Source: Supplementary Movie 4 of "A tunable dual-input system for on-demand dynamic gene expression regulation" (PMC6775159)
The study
The authors combine a Tet-On promoter, switched on by doxycycline (Doxy), with a destabilising domain (DD) that marks the fused protein for degradation unless the drug trimethoprim (TMP) is present. They test control of protein levels in mammalian cells.

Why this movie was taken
It is one of a set of computer-run feedback experiments on mouse embryonic stem cells (EF1a-rtTA_TRE3G-DDmCherry) in a microfluidic chip. These cells were given Doxy (1000 ng/mL) but never TMP. After a 120 min calibration with continuous Doxy, a relay controller gives Doxy when measured fluorescence is below the reference and plain medium when above. Top left: greyscale transmitted-light image (apparently phase contrast). Top right: DDmCherry fluorescence, shown in grey, with clock. Middle plot: normalised cell fluorescence (red) and reference, 50% of the calibration average (blue). Bottom plot: Doxy input (black). One frame per 60 min, from -120 to 1260 min; control starts at 0. No scale bar.

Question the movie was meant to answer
How does DDmCherry fluorescence behave relative to the set reference when only Doxy is used as the control input?

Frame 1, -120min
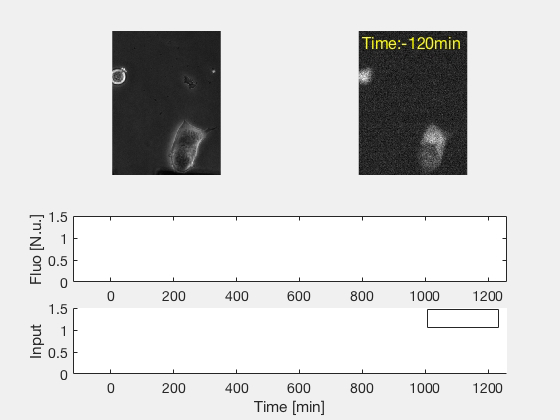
Mouse embryonic stem cells here carry a two-step control on one protein. The EF1a promoter drives rtTA continuously; when doxycycline binds rtTA, it activates TRE3G and the cells transcribe DDmCherry. The destabilising domain then sends the new protein to the proteasome unless trimethoprim binds and stabilises it. With no TMP, mCherry level should reflect Doxy-driven synthesis balanced against rapid degradation and dilution by growth. The experiment asks whether switching transcription alone can hold that level at half its calibration average. Doxy must wash out, rtTA must leave the promoter, and existing mRNA must decay before synthesis stops, so delay is expected even though the protein itself is short-lived.

At the start of calibration, the cells already contain detectable DDmCherry. The authors treated them with Doxy before loading the chip, so synthesis and loss may already be near balance, although autofluorescence could contribute. They also report that maximal induction is lower without TMP, so this starting level is probably well below what the promoter gives with both drugs. A small, spread cluster, probably a few closely joined cells, adheres to the chamber floor and extends a thin process. One part of it is clearly brighter than the rest, with a sharp boundary, suggesting that expression differs between cells, though thickness could also matter. A separate rounded, phase-bright cell also fluoresces; it may be loosely attached, dividing or dying. The plots are still empty, so no control response can be judged yet.

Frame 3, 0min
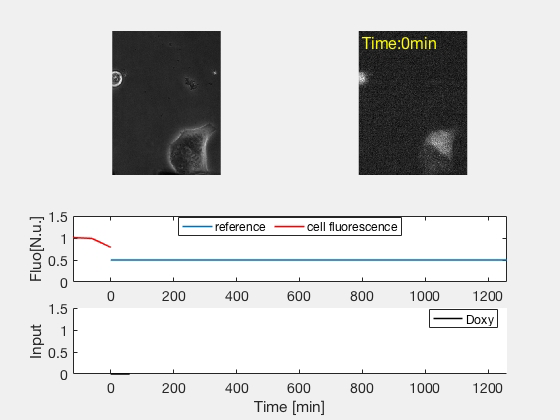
The cells' average DDmCherry signal falls by about a fifth while Doxy is still supplied, so Doxy withdrawal cannot explain the fall. The trace stays near 1 for the first hour, which suggests synthesis and loss are roughly balanced, then drops to about 0.8.

The adherent cluster flattens and widens by nearly a fifth over these two hours, while its summed fluorescence falls by no more than about a tenth. Spreading the same protein over more area therefore explains at least half of the dimming, and little protein need have been lost. The rounded bright cell also slips partly out of view just as the trace drops. The hourly steps follow cluster and rounded cell together better than the cluster alone, so that cell was probably counted and its partial exit probably deepens the fall. The bright part of the cluster stays bright and sharply bounded while its neighbour fades, which favours differing DDmCherry content between cells, though thickness may contribute.

The reference is now set at 0.5. Because the cells are above it, the relay selects plain medium, and Doxy input starts at zero.

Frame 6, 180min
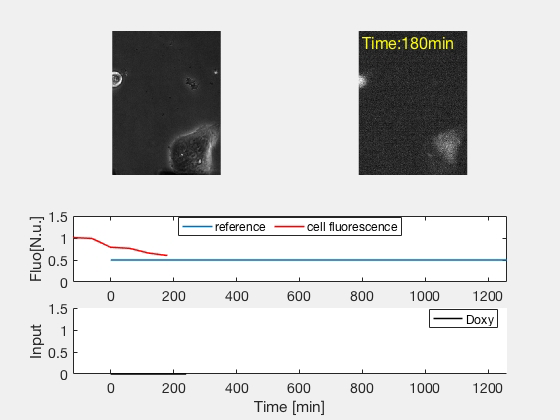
With Doxy withdrawn, the cells make less DDmCherry than they lose, and normalised fluorescence falls from about 0.8 to 0.6. The trace barely changes in the first hour, falls fastest in the second, then slows. Those steps are partly set by the separate rounded cell, which moves further into view at 60 min and partly out again by 120 min and was probably counted. Measured alone, the adherent cluster already dims by about a tenth in the first hour and keeps dimming. Some lag is still expected, as Doxy clears and existing mRNA decays, but it is less distinct in these cells than the trace suggests.

The cluster widens by only about a tenth, yet its summed fluorescence falls by about a quarter, so the cells really lose protein rather than just flatten. The dimmer part nears background, and the brighter part fades and loses its sharp edge. The rounded cell stays bright, perhaps because it is thick, autofluorescent or no longer degrading protein normally.

Without TMP, degradation alone would probably be faster than this, so residual synthesis from remaining mRNA may be slowing the fall, while the rounded cell or background signal props up the average. Still above 0.5, the cells continue to receive plain medium.

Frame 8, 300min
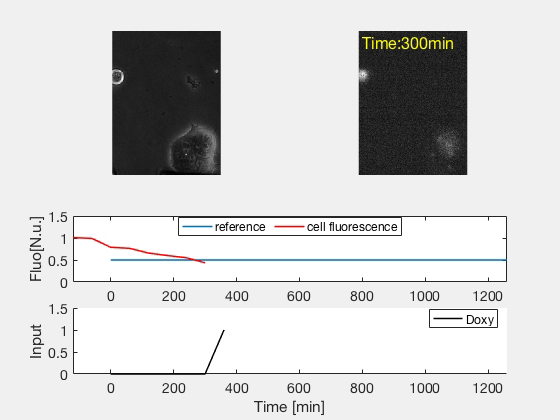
The cells have lost enough DDmCherry to cross the reference, so the relay now calls for Doxy. Normalised fluorescence slips from about 0.6 to 0.55 in the first hour, then to about 0.43 in the second, crossing 0.5 roughly 4.5 h after withdrawal. The faster second hour means the earlier slowing was not the signal settling onto a background floor. mRNA left from the Doxy period is probably running down, leaving degradation and dilution less opposed.

The adherent cluster becomes rounder in outline and its phase halo strengthens, but its area hardly changes. Its summed fluorescence nevertheless falls by nearly half, so shape cannot explain the dimming and real protein loss is the best reading. The rounded cell stays bright and moves slightly further into view while the trace falls. It therefore does not drive this decline, although, if counted, it adds a fairly constant amount and makes the average fall less than the adherent cells do.

The input's slope only joins hourly points: the command switches from off to on. No response to Doxy is visible yet; transcription, translation and mCherry maturation must come first, so the signal could undershoot further.

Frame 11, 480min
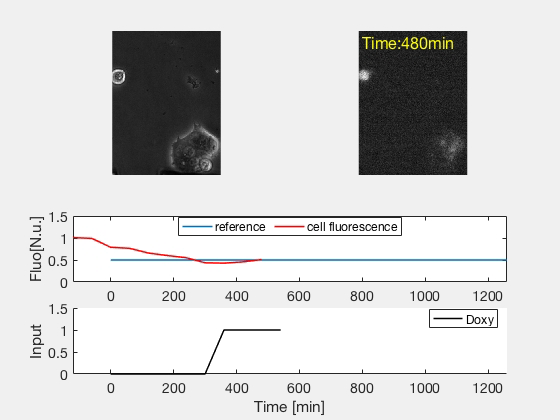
Renewed Doxy has probably restarted DDmCherry synthesis, and the cells now make the protein faster than they lose it. Their signal bottoms out near 0.43 in the first hour, edges up in the second, then climbs faster to about 0.51. This accelerating rise fits mRNA building up before translation and mCherry maturation reveal it. The extra undershoot I allowed for is very small, and the cluster's summed fluorescence is also level for that hour, so synthesis probably balanced loss within about an hour. Without TMP, the short-lived protein can evidently still recover through transcription alone.

The adherent cluster remains dim: its summed fluorescence has risen by only about a tenth, so the recovery is modest. The separate rounded cell moves further into view at 360 min without lifting the trace, so it probably does not drive the rise. Clearer internal outlines show several cells in the cluster, and one rounds up and becomes phase-bright by 480 min, perhaps entering mitosis or dying.

Doxy stays on although the signal is marginally above 0.5, so the relay probably tolerates a small error before switching; mRNA already made could carry the signal higher even after withdrawal.

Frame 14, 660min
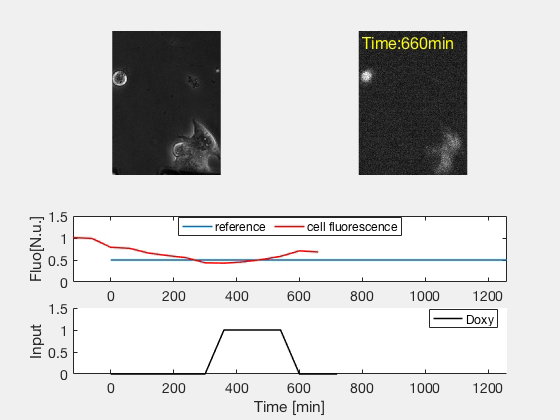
The cells overshoot the reference because they keep making DDmCherry after the relay stops calling for Doxy. Their signal reaches about 0.58 by 540 min, and the command switches to plain medium, yet the steepest rise follows, to about 0.71 at 600 min. Residual Doxy, mRNA already made and mCherry still maturing probably carry synthesis on. By 660 min it is near 0.68, so synthesis and loss are roughly balanced; so small a dip does not yet establish a decline.

The adherent cluster visibly brightens. Its summed fluorescence rises by about half or more while its area shrinks by only about a twentieth, so this is real accumulation, with little help from the notch and gap that open along its margin. One side stays much dimmer, so cells probably respond unequally. The separate rounded cell comes fully into view at 660 min without raising the trace.

The phase-bright cell seen at 480 min looks irregular at 540 min, and a second small bright body lies deeper in the cluster; neither is distinct by 600 min. They could be daughters re-spreading after mitosis, or one cell blebbing as it dies, since no division is resolved. Other cells on the opposite side of the cluster are rounded at 600 and 660 min.

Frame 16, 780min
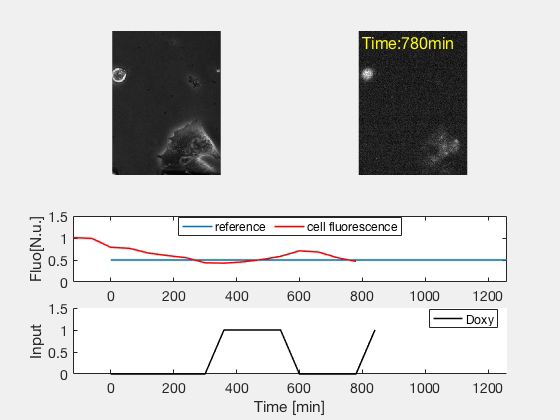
The cells are now losing DDmCherry faster than they make it, so the small dip at 660 min was the start of a real decline. Normalised fluorescence falls from about 0.68 to 0.55, then to 0.47, and the relay calls for Doxy again. This repeats the earlier sequence, in which residual Doxy and mRNA probably run down and leave degradation and dilution unopposed.

Cell shape contributes about as much as protein loss. The cluster spreads into a broad, thin sheet with a spiky free edge, and its area grows by more than a quarter while its summed fluorescence falls by about a quarter. That combination makes the average fall look steeper than during the first withdrawal, so faster mRNA loss need not be invoked. It also means the relay calls for Doxy while the cluster as a whole holds somewhat more DDmCherry than it did at the first call.

The rounded cell at the free edge shrinks from view and is no longer distinct by 780 min. It may have re-spread after mitosis, though no division is resolved. On the opposite flank a cleft persists between the main sheet and a strand of cells. The remaining signal lies mainly over the thicker centre. The separate rounded cell stays bright, so it does not drive the decline.

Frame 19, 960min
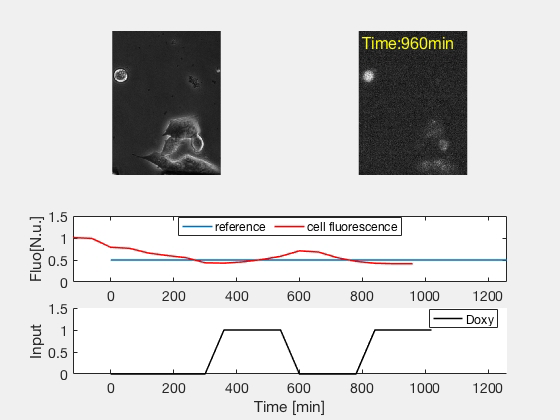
The cells do not visibly raise DDmCherry despite three hours of commanded Doxy. Their average signal slips from about 0.47 to 0.43 in the first hour, then flattens near 0.41, whereas after the first Doxy return it was back near 0.5 by this point. The adherent cluster's summed fluorescence also falls by about a fifth over the three hours, so loss still slightly exceeds synthesis and the poor recovery is not only a matter of shape. Residual decline from the previous withdrawal, before new mRNA and mature mCherry build up, probably accounts for part of it.

Spreading adds to the low average: by 840 min the cluster has widened further and put out a long process on one side. It then breaks up. The cleft in its flank widens into a broad gap, and by 960 min a compact group, a rounded cell and a spread group are partly separated. Their signal stays dim and patchy, with the rounded cell among the brighter patches. Uneven responses, or imperfect Doxy delivery, could contribute to the slow recovery. The rounded cell may be entering mitosis or detaching.

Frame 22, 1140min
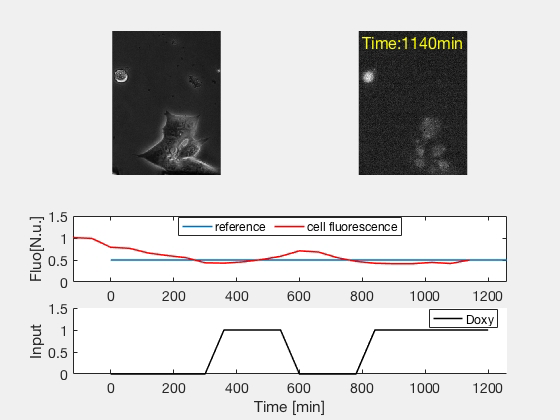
The cells are now accumulating DDmCherry, and they begin before the average shows it. The trace wavers between about 0.41 and 0.43 until 1080 min, then rises to about 0.49. The adherent cluster's summed fluorescence, however, is already up by about a third at 1080 min, five hours after Doxy was called back, and by about 60% at 1140 min. The cluster widens by about a tenth meanwhile, and the average probably includes a constant contribution from the separate rounded cell, so new protein is partly hidden. At 1140 min several separate fluorescent patches, probably individual cells, have brightened, which supports new synthesis in more than one cell.

The cluster also closes its gap and rejoins. The cell rounded at 960 min appears to settle into that gap and flatten, so it did not detach and mitotic rounding remains possible, though no division is resolved.

The first recovery took the average back to 0.5 in about three hours, after a withdrawal that was no shorter, so longer promoter shut-off cannot explain the delay. Once it starts, the rise is about as fast as before; the difference is that decline continued for longer after the call. Spreading and growth, changed cell state or uneven Doxy delivery might all contribute. Doxy remains on, as the signal has barely reached the reference, so another overshoot is possible.

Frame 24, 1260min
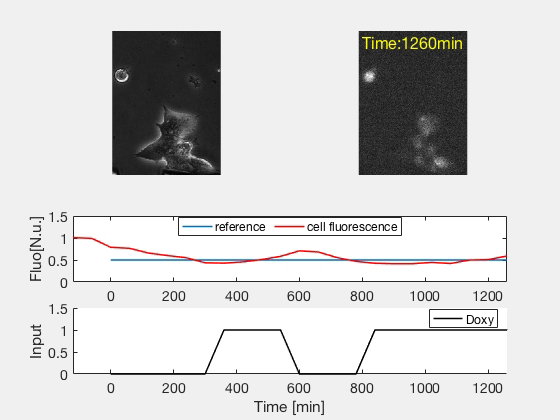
The cells keep accumulating DDmCherry under Doxy and move clearly above the reference: their signal holds near 0.5 for an hour, then reaches about 0.59 by 1260 min. Synthesis now outpaces degradation and dilution, but not equally everywhere. A cell at the wall-side edge of the cluster brightens most, while a neighbouring patch dims, so the average hides uneven expression. The cluster opens notches along its margin, but its area hardly changes in the last hour, so thickening adds little to the rise.

The adherent cells' summed fluorescence has climbed by about a third since 1140 min and is back to roughly 75-95% of its value when control began. It is now spread over about 1.7 times the area, probably through growth as well as flattening, which is why the average stands lower. The separate rounded cell stays bright regardless of Doxy command and has neither spread nor divided, perhaps because it is dying or autofluorescent.

Doxy remains on at 1200 min although the signal is marginally above 0.5, as it did at 480 min, so the relay probably tolerates small errors. The movie ends before another withdrawal can act.

Overall, Doxy alone makes the cells swing slowly between about 0.41 and 0.71 after the first crossing rather than settle at 0.5. Delayed changes in transcription and mRNA, together with cell spreading, probably limit control even though the protein is destabilised.

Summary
These mouse embryonic stem cells make DDmCherry when doxycycline-bound rtTA activates TRE3G. Without trimethoprim, the destabilising domain marks the protein for degradation, so its level depends on synthesis against degradation and dilution. During calibration (-120 to 0 min), normalised fluorescence fell from about 1 to 0.8 although Doxy was supplied, largely because the cells spread and a bright rounded cell slipped partly out of view. After withdrawal at 0 min, the cells lost protein and crossed the reference of 0.5 at about 270 min. Doxy was called back at 300 min. The signal bottomed near 0.43, regained 0.5 by 480 min and peaked near 0.71 at 600 min, after the command had switched off. It crossed below the reference before 780 min and stayed near 0.41-0.43 until 1080 min, despite renewed Doxy. It reached about 0.5 at 1140 min and 0.59 at 1260 min. Residual Doxy, mRNA decay, translation and mCherry maturation probably cause these delays. The cluster meanwhile spread, partly separated and rejoined, and covered about 1.7 times its area at the start of control. Its summed fluorescence was already rising by 1080 min and ended at roughly 75-95% of its level when control began, so spreading and growth hide much of the late recovery in the average.

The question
With Doxy alone, DDmCherry does not settle at the reference. It moves slowly around 0.5, between about 0.41 and 0.71 after first crossing it, with slow decline, overshoot and prolonged undershoot. The 300, 600-660, 960 and 1260 min frames show this best. The movie answers clearly for this one experiment: transcriptional switching moves the signal in both directions but holds it only loosely. It answers only partly why. Few cells are visible, spreading changes the average, the rounded cell was probably counted, and mRNA and actual Doxy exposure are not shown. With barely more than one cycle, sustained oscillation is unproven. In the companion movie with both drugs (Supplementary Movie 3), the signal crossed 0.5 sooner, at about 3 h, but then also lingered below it for hours. The authors judge fixed set-point control comparable with one or both inputs, and dual input better for a changing reference.

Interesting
First, the average recovered more slowly the second time: about six hours after Doxy's return, against three. Summed fluorescence narrows this difference, because it was clearly up by five hours against four, and the later rise was about as fast once begun. Spreading and growth probably explain part; changed cell state or poor drug delivery could explain the rest. The authors added a tracer dye to the Doxy medium, so showing its trace would test delivery, and repeated identical Doxy pulses with live mRNA imaging would test the cells' response.

Second, the separate rounded cell stays bright while the adherent cells dim, and in 23 h it neither spreads nor divides. The display seems to be scaled frame by frame, but the cell remains bright relative to image noise too. It may be dying, autofluorescent or failing to degrade DDmCherry. I am confident of the persistence but not the cause. A viability dye, a reporter-free control and a proteasome inhibitor would help.

Third, the adherent cells fluoresce unequally, from the sharply bounded bright part in the first frame to the separate patches at 1260 min. Variable rtTA, promoter silencing or degradation could cause this, but thickness and overlap also contribute, so I am moderately sure. A constitutive reference fluorophore, single-cell tracking and rtTA staining would test it.

